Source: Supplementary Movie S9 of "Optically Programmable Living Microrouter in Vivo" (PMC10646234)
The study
In blood vessels of living, anaesthetised adult zebrafish (tail), the authors use scanning optical tweezers (1064 nm) to trap five of the fish's own red blood cells (RBCs), arrange them in a pentagon and spin each one in a chosen direction. They study the local flow this makes and how it acts on nearby objects.

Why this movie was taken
It tests the five-RBC device on nanodrugs, urokinase-loaded mesoporous silica nanoparticles microinjected into the blood. Images are transmitted-light, greyscale, 60x water objective; there is no fluorescence channel. In the labelled opening frame, numbers 1-5 mark the RBCs, red dashed circles mean clockwise and blue anticlockwise rotation, and black dashed lines accompany the labels Branch I and Branch II. The paper describes two tests: a single nanodrug near a vessel branch, and a swarm with the device between it and a thrombus on the vessel wall. The later, unlabelled scene is probably the second test (not certain). It is marked Speed: X3. No clock or scale bar is visible in the frames seen; RBCs average about 8.6 µm.

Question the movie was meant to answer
How do nanodrugs move, singly or in numbers, near the rotating RBCs?

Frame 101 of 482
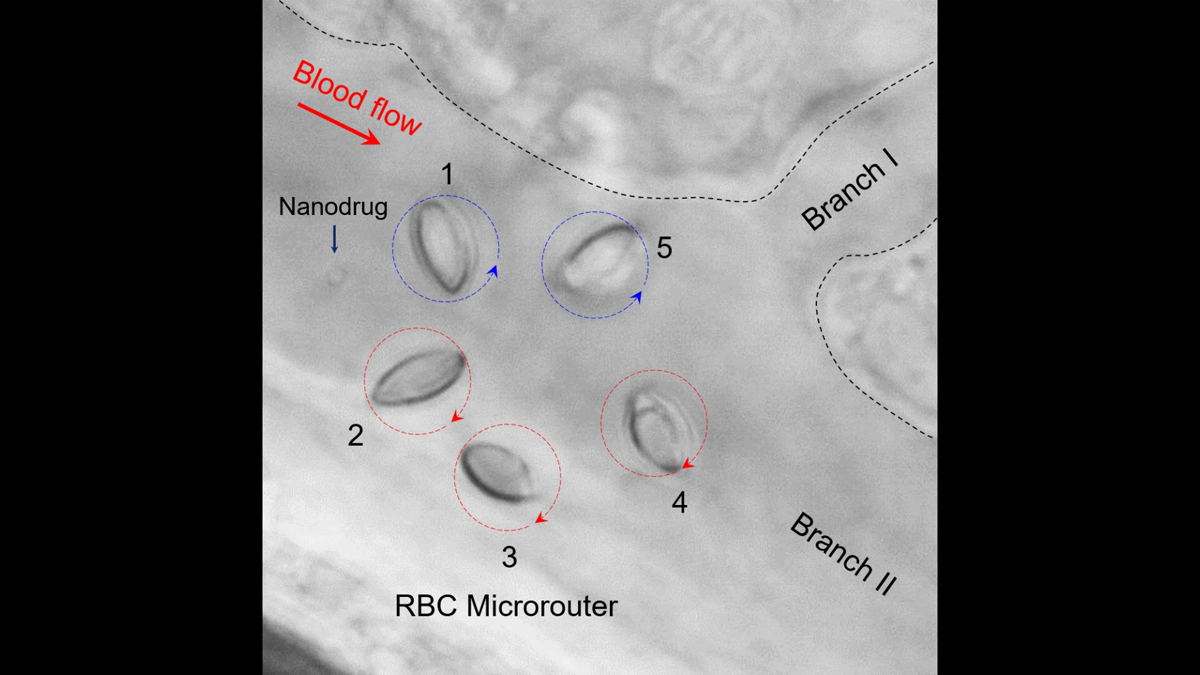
Five of the fish's own red cells are held by light in a tail vessel, just upstream of where it divides into Branch I and Branch II. Zebrafish RBCs are nucleated, flattened ellipsoids, and the spindle-like profiles here suggest cells seen nearly edge-on. Normally plasma and cells flow together, and a small particle is carried into a branch according to the streamline it occupies. At this scale viscosity dominates, so a spinning cell drags the surrounding plasma with it and can shift those streamlines locally.

The marked directions predict a route. RBC 1 (anticlockwise) and RBC 2 (clockwise) should both drive plasma downstream through the gap between them, and RBCs 5 and 4 should do the same at the far side. Neighbours turning the same way, such as 2 and 3, should shear the plasma between them rather than pump it. The experiment asks whether this flow can steer a urokinase-loaded particle.

At present the nanodrug, a faint spot, lies upstream of the 1-2 gap and has not entered the pentagon. Its apparent size, probably enlarged by optical blur or clumping, is not a reliable particle diameter. No untrapped RBCs are evident nearby. The cells' differing orientations fit rotation, but one frame cannot demonstrate spin or flow.

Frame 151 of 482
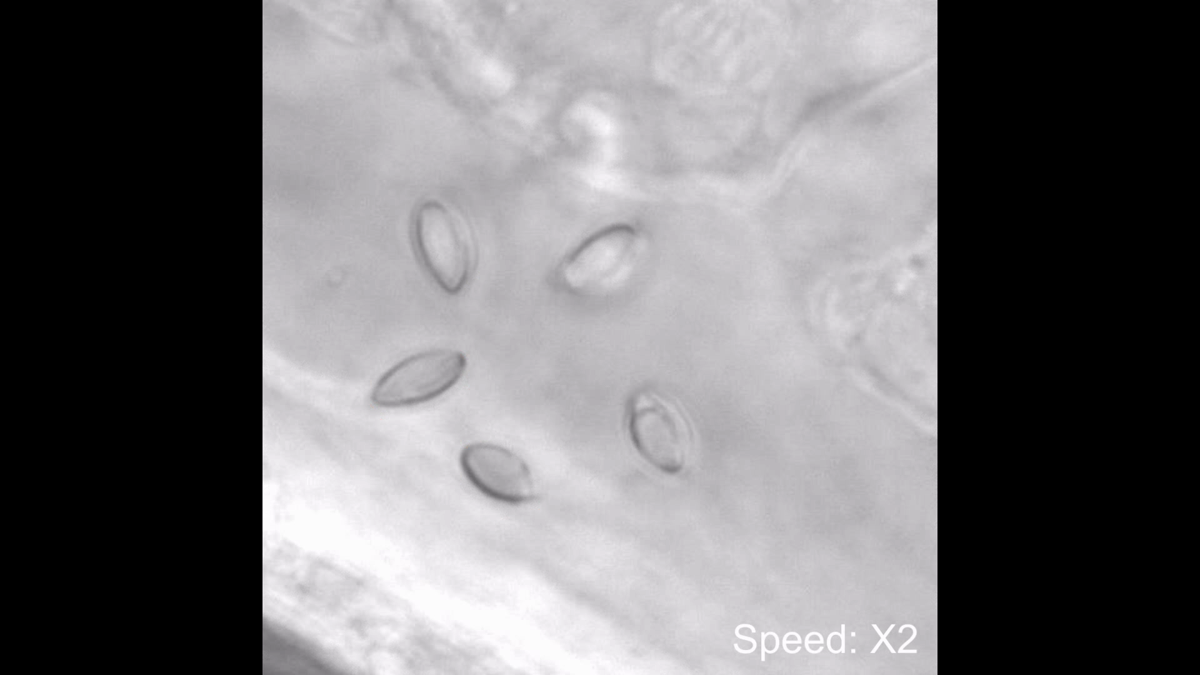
The system has not visibly changed. All five red cells keep the same orientations and spacing, and the nanodrug is still just upstream of the gap between RBCs 1 and 2. Cells turning independently would be unlikely all to return to the same angles at once, so this is probably the same moment: a held, annotated image giving way to the start of playback, now marked X2. The stillness therefore doesn't show that the plasma is stagnant, that the cells are not being driven, or that the particle is stuck to the endothelium.

This is best read as the starting state. My earlier remark that the cells' differing orientations fit rotation was weak, because static trapping could produce the same arrangement. The test comes next: whether the cells turn in the marked directions, and whether the particle enters the 1-2 gap or passes around the group with the blood flow.

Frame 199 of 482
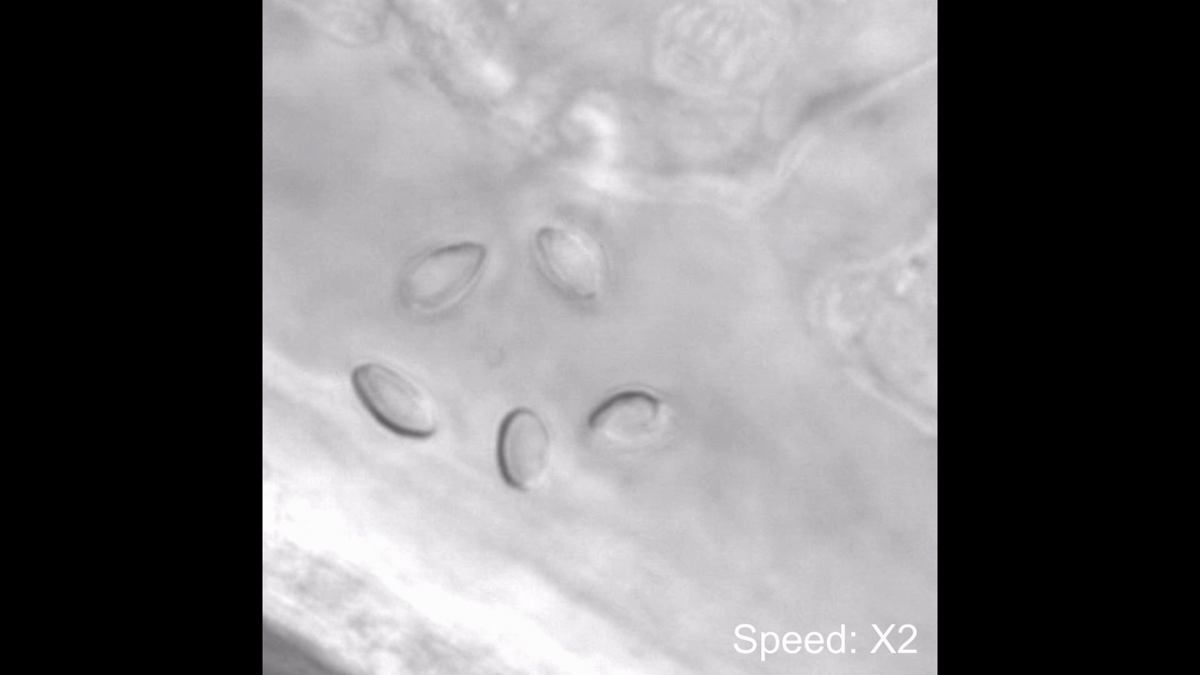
The red cells are now turning and the nanodrug takes the predicted route: it passes through the gap between RBCs 1 and 2 into the middle of the pentagon. RBCs 1 and 5 make just over three full turns anticlockwise and RBC 4 the same clockwise, in step. RBC 2 also turns clockwise but slips, gaining only about half a turn for each turn of the others, and RBC 3 turns clockwise with stalls; both lie nearest the vessel wall, where extra drag may hold them back.

The particle barely advances at first, moves fastest while crossing the 1-2 gap, at nearly one cell length per red-cell turn, then slows inside to less than half that. It goes in steps, roughly one per turn, with short halts and small slips back, as expected if it is paddled by turning cells. That pattern fits plasma dragged inward by two counter-rotating cells, although background flow or optical pull may add to it. The nanodrug keeps moving without sticking to a red cell; its changing contrast probably means it shifts in depth. It has not yet reached the 5-4 exit, so branch choice remains open.

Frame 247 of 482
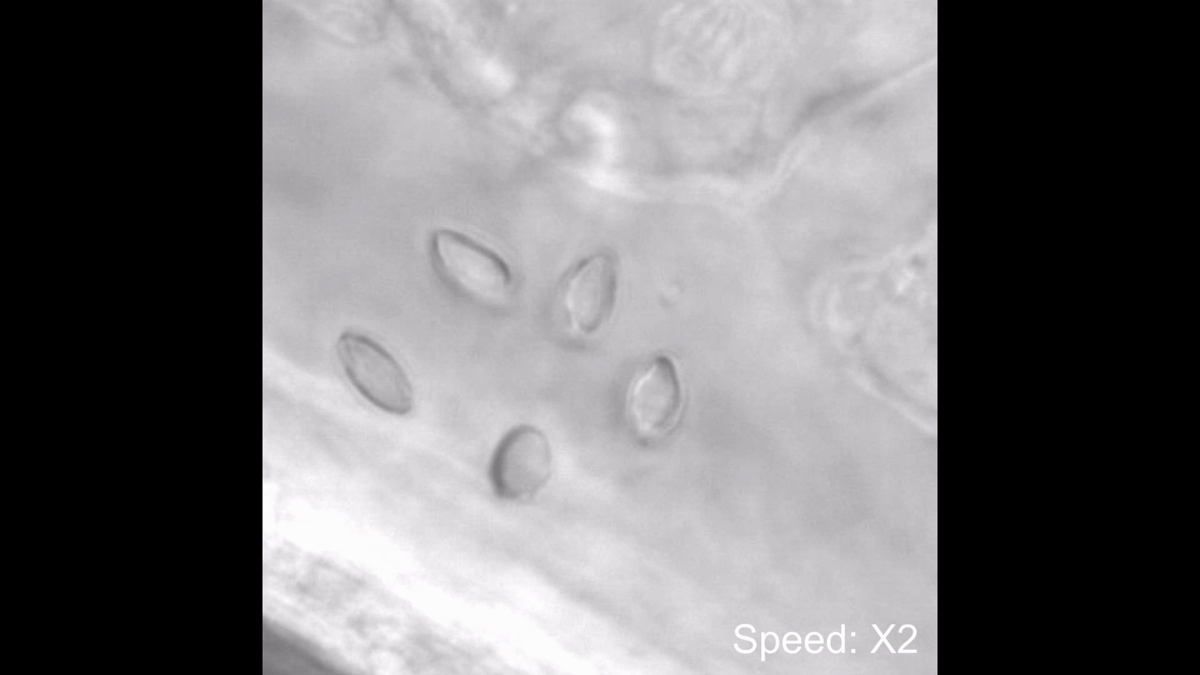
The rotating red cells now pass the nanodrug out of the pentagon. It drifts slowly across the middle, at less than half a cell length per turn and in a zigzag that repeats about once per turn, then roughly doubles its speed as it crosses the gap between RBCs 5 and 4, and curves around the downstream side of RBC 5 without sticking to it. RBCs 1 and 5 make a further three and a third turns anticlockwise and RBC 4 as many clockwise, so the facing sides of RBCs 5 and 4 both drag plasma outward. The second acceleration, again at a counter-rotating pair, strengthens the pumping explanation, and so does the once-per-turn zigzag, which steady blood flow would not produce.

The curve matches the circulation expected around RBC 5, whereas the flow around RBC 4 would bend the other way. Small differences in position within the gap probably decide which flow captures a particle. Blood entering the branch on RBC 5's side could also draw it there, and only reversed rotation or no rotation would separate these. The nanodrug is heading toward that branch but hasn't visibly entered it. RBC 2 still turns clockwise at half pace, and RBC 3 clockwise with stalls.

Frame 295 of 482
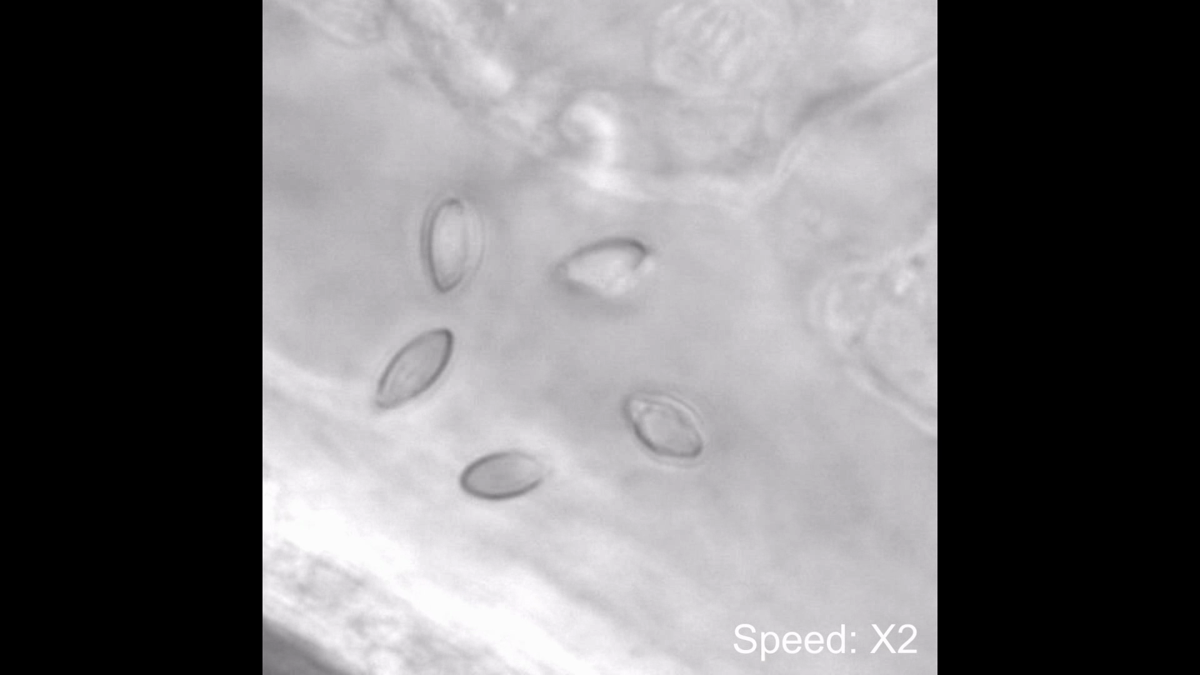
The nanodrug leaves the rotating cells and reaches the mouth of the branch on RBC 5's side. Rather than continuing around RBC 5, it drifts away on a nearly straight course, so the circulation seems to have deflected the particle without capturing it in orbit.

It slows to roughly half its initial speed over this stretch, from about 0.7 to under 0.4 cell lengths per red-cell turn, and the strong once-per-turn stepping seen among the cells fades. That fits stirring by the cells weakening with distance, leaving slower plasma flow to carry it toward the branch. This supports local pumping but doesn't exclude blood flow as the force that selected the branch. The particle changes contrast as it goes, probably because it shifts in depth, but it can be followed without a break to the branch mouth.

RBCs 1 and 5 make another three and a third turns anticlockwise and RBC 4 as many clockwise, so the drive has not stopped. Their centres also circle as they turn, probably because the light pulls them off-centre, making the stirring uneven. RBC 2 keeps slipping at about half their pace, and RBC 3 stalls for much of the time, both still clockwise.

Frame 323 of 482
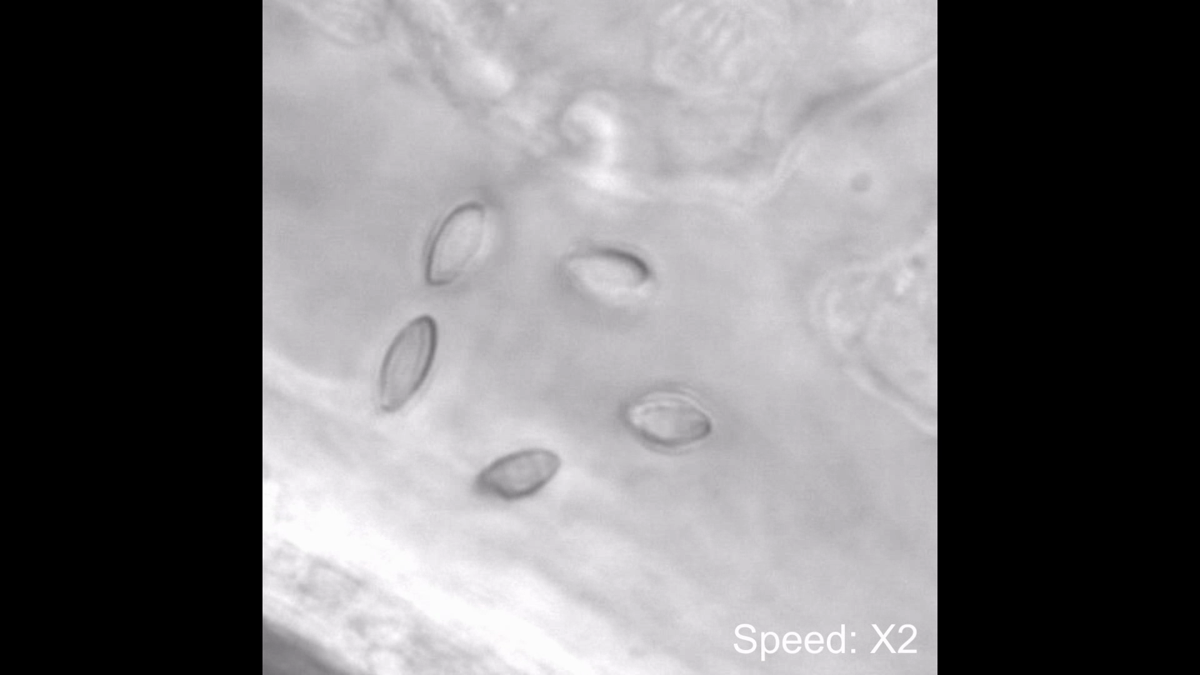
The nanodrug has now entered the branch on RBC 5's side. It stays visible all the way, turning from a faint two-toned spot into a dark, distinct one as it nears another focal depth, and ends between the branch's two walls, nearly three cell lengths from RBC 5. It moves at less than half a cell length per red-cell turn and then almost stops, as expected where the cells' stirring has faded and only weak plasma flow carries it.

All five red cells keep driving the plasma: their centres trace small loops, anticlockwise for 1 and 5, clockwise for 2, 3 and 4, as marked. RBCs 1, 4 and 5 make almost two full turns, while RBC 2 makes about one. RBC 3 falls further out of step and briefly looks rounded, probably tipping out of plane. A cell that slips still circles with its trap, so it goes on stirring, but probably less evenly. The steady drive supports pumping toward this exit, but without reversed rotation, natural inflow could still have chosen the branch.

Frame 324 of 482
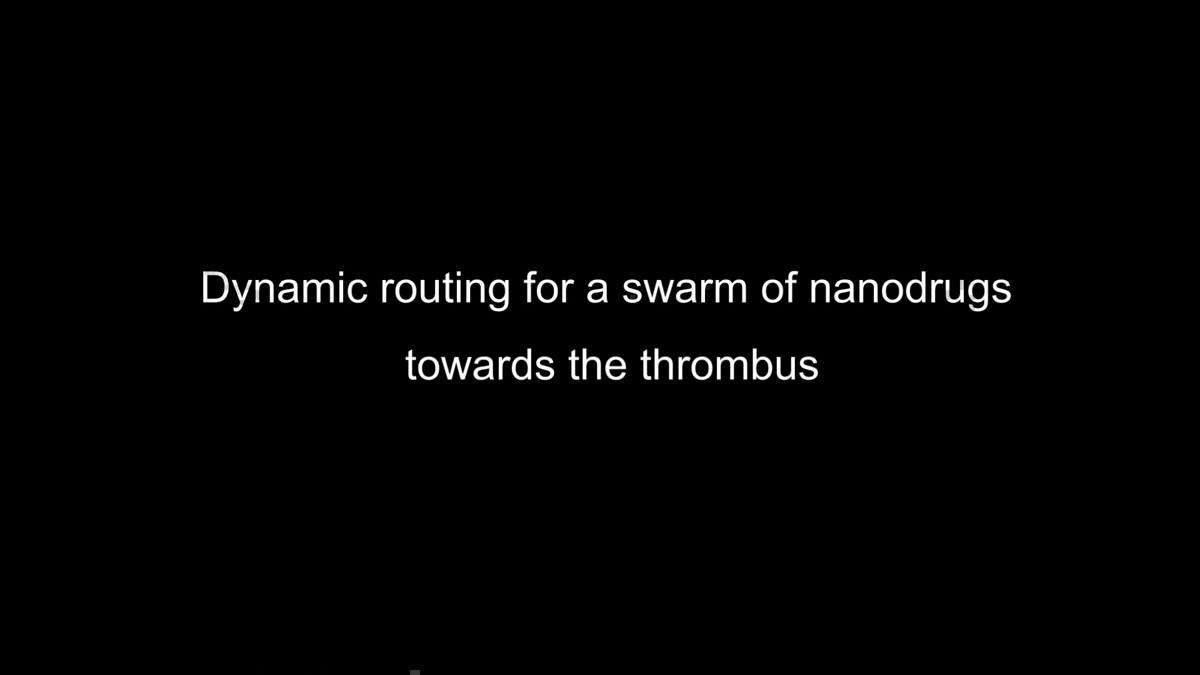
No living tissue is visible here: a title card ends the single-particle test and announces a swarm of nanodrugs routed toward a thrombus. The first nanodrug was last seen inside the branch on RBC 5's side, moving very slowly, so its later fate is unknown. The card also settles that the coming scene is the second test, though "routing" is the authors' claim until the particles show it.

The biological problem now changes from choosing a branch to reaching a wall. Plasma slows toward the endothelium, and flow tends to skirt a clot, so particles passing nearby may rarely touch it. Rotating red cells could help by driving plasma across the vessel toward the thrombus. Urokinase is known to convert plasminogen to plasmin, which digests fibrin, but arrival alone would not show drug release or clot breakdown. The useful evidence will be many particles crossing toward the thrombus through the rotating group, rather than following the vessel past it.

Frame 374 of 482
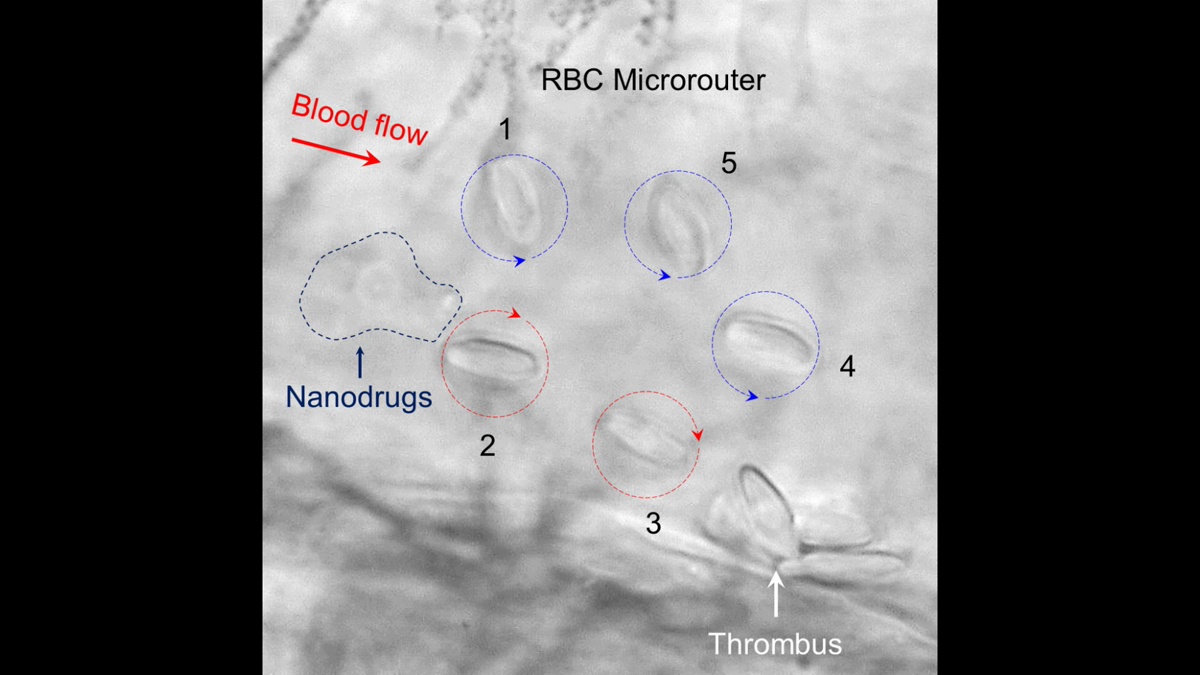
The second test starts with five trapped red cells set between a swarm of nanodrugs and a thrombus on the vessel wall. Compared with the first test, only RBC 4 has its marked direction reversed, to anticlockwise. RBCs 1 and 2 should still draw plasma into the pentagon, but the facing sides of RBCs 3 and 4 should now drive it out, aimed almost directly at the clot. RBCs 4 and 5 now turn alike and should mostly shear the plasma between them.

Blood flow is marked roughly parallel to the wall, so unaided particles would probably pass the thrombus. The visible clot is several red cells crowded at the wall, one standing into the lumen; fibrin and thrombocytes, the fish's platelet equivalents, can't be distinguished without labels.

The swarm lies just upstream of the 1-2 gap, its one distinct spot beside RBC 2. Its other particles are barely resolved, probably out of focus. Rotation and transport are not yet shown.

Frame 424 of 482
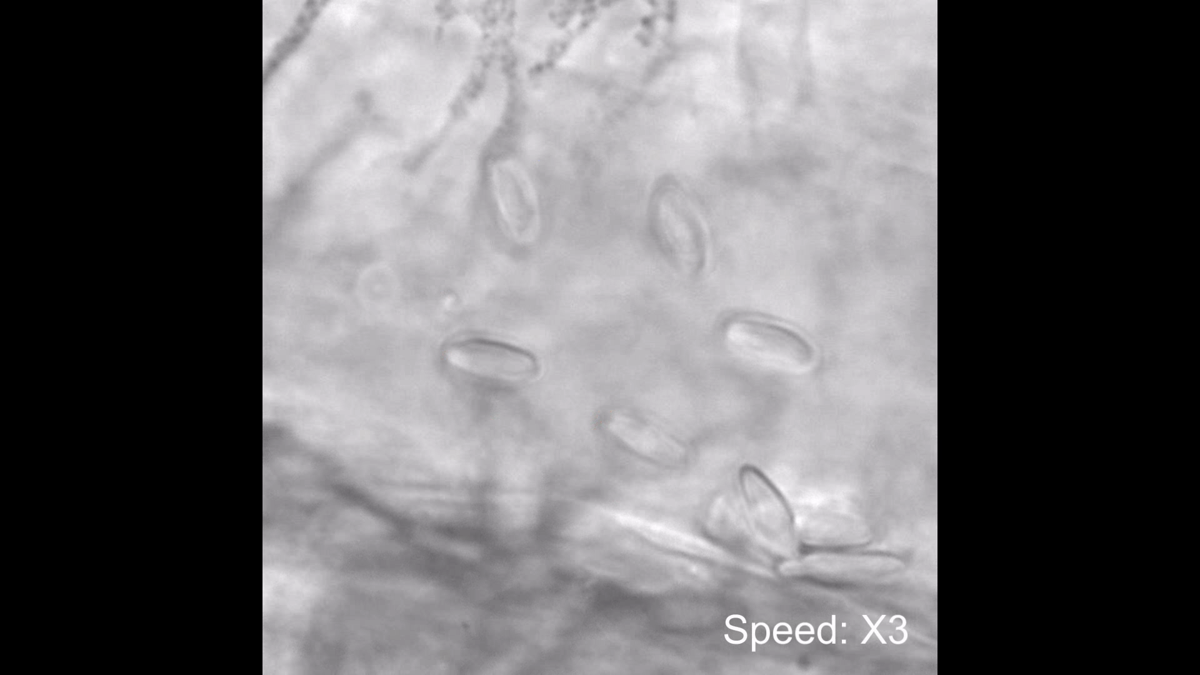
The second test has not visibly advanced. All five red cells keep almost the same angles and positions, the distinct nanodrug spot is still beside RBC 2 at the mouth of the 1-2 gap, and the thrombus is unchanged. As at the start of the first test, this is probably the annotated still giving way to playback, so the stillness says nothing about blood flow, rotation or how firmly the clot is attached.

With the outline gone, the swarm looks sparse: one compact spot and, farther upstream, a faint ring, probably a particle or clump out of focus. Single mesoporous silica nanoparticles are usually too small to resolve in transmitted light, so visible spots may be aggregates and many particles could be present unseen. Transport can therefore be judged only from the few that show. The compact spot is well placed to test whether RBCs 1 and 2 draw it inward and RBCs 3 and 4 then send it toward the clot.

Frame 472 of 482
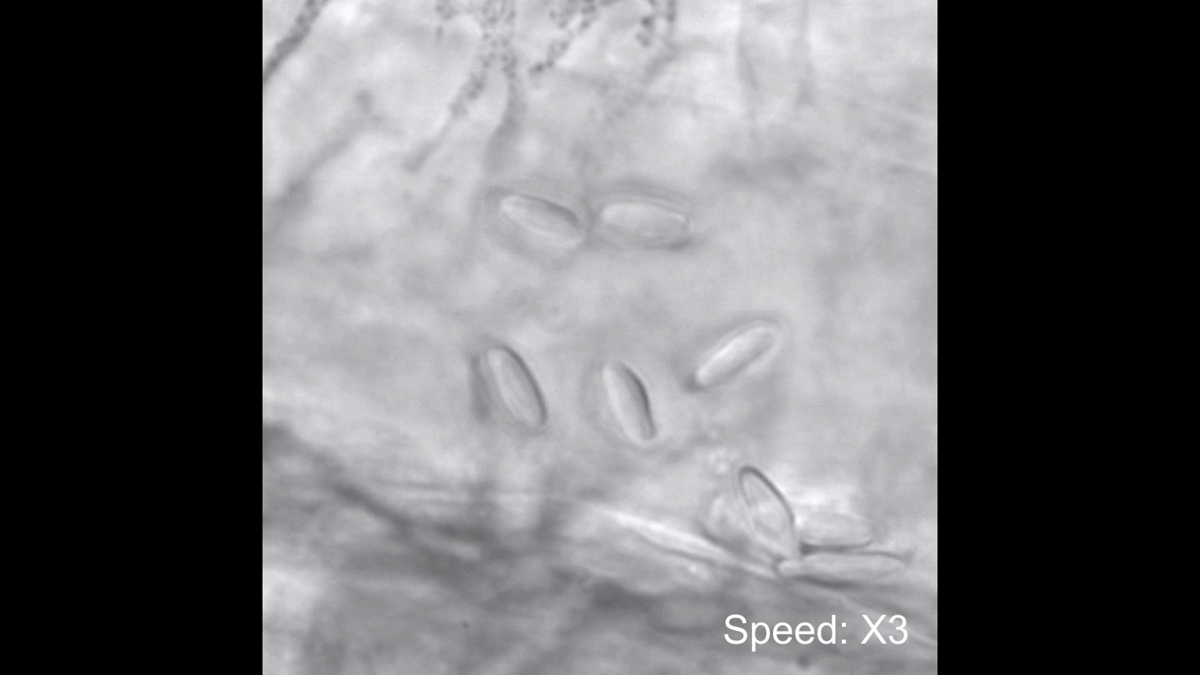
The rotating red cells carry a small group of nanodrugs through the pentagon to the edge of the thrombus. RBCs 1 and 4 make between six and seven full turns anticlockwise and RBC 2 as many clockwise. RBC 3 turns clockwise but stalls at times, losing about two turns, and RBC 5 turns anticlockwise throughout but slips, gaining only about half a turn for each turn of the others.

The nanodrugs hardly advance at first, move fastest through the 1-2 gap, slow in the middle, then speed up again between RBCs 3 and 4. Several specks become visible inside and travel together, consistent with plasma carrying them rather than each moving independently. The faint ring follows late: it creeps toward the 1-2 gap for most of this stretch, then passes through it into the pentagon just as the leading group nears the clot.

The group's path bends out of the marked blood-flow direction toward the wall. With RBC 4 reversed, particles now leave through the 3-4 gap instead of 5-4, which strengthens the pumping explanation, though this is a different site with its own background flow.

The leading particles are still short of the clot's upright red cell by under half a cell length. The clot looks unchanged, so delivery close to it is shown, but not binding, urokinase release or lysis.

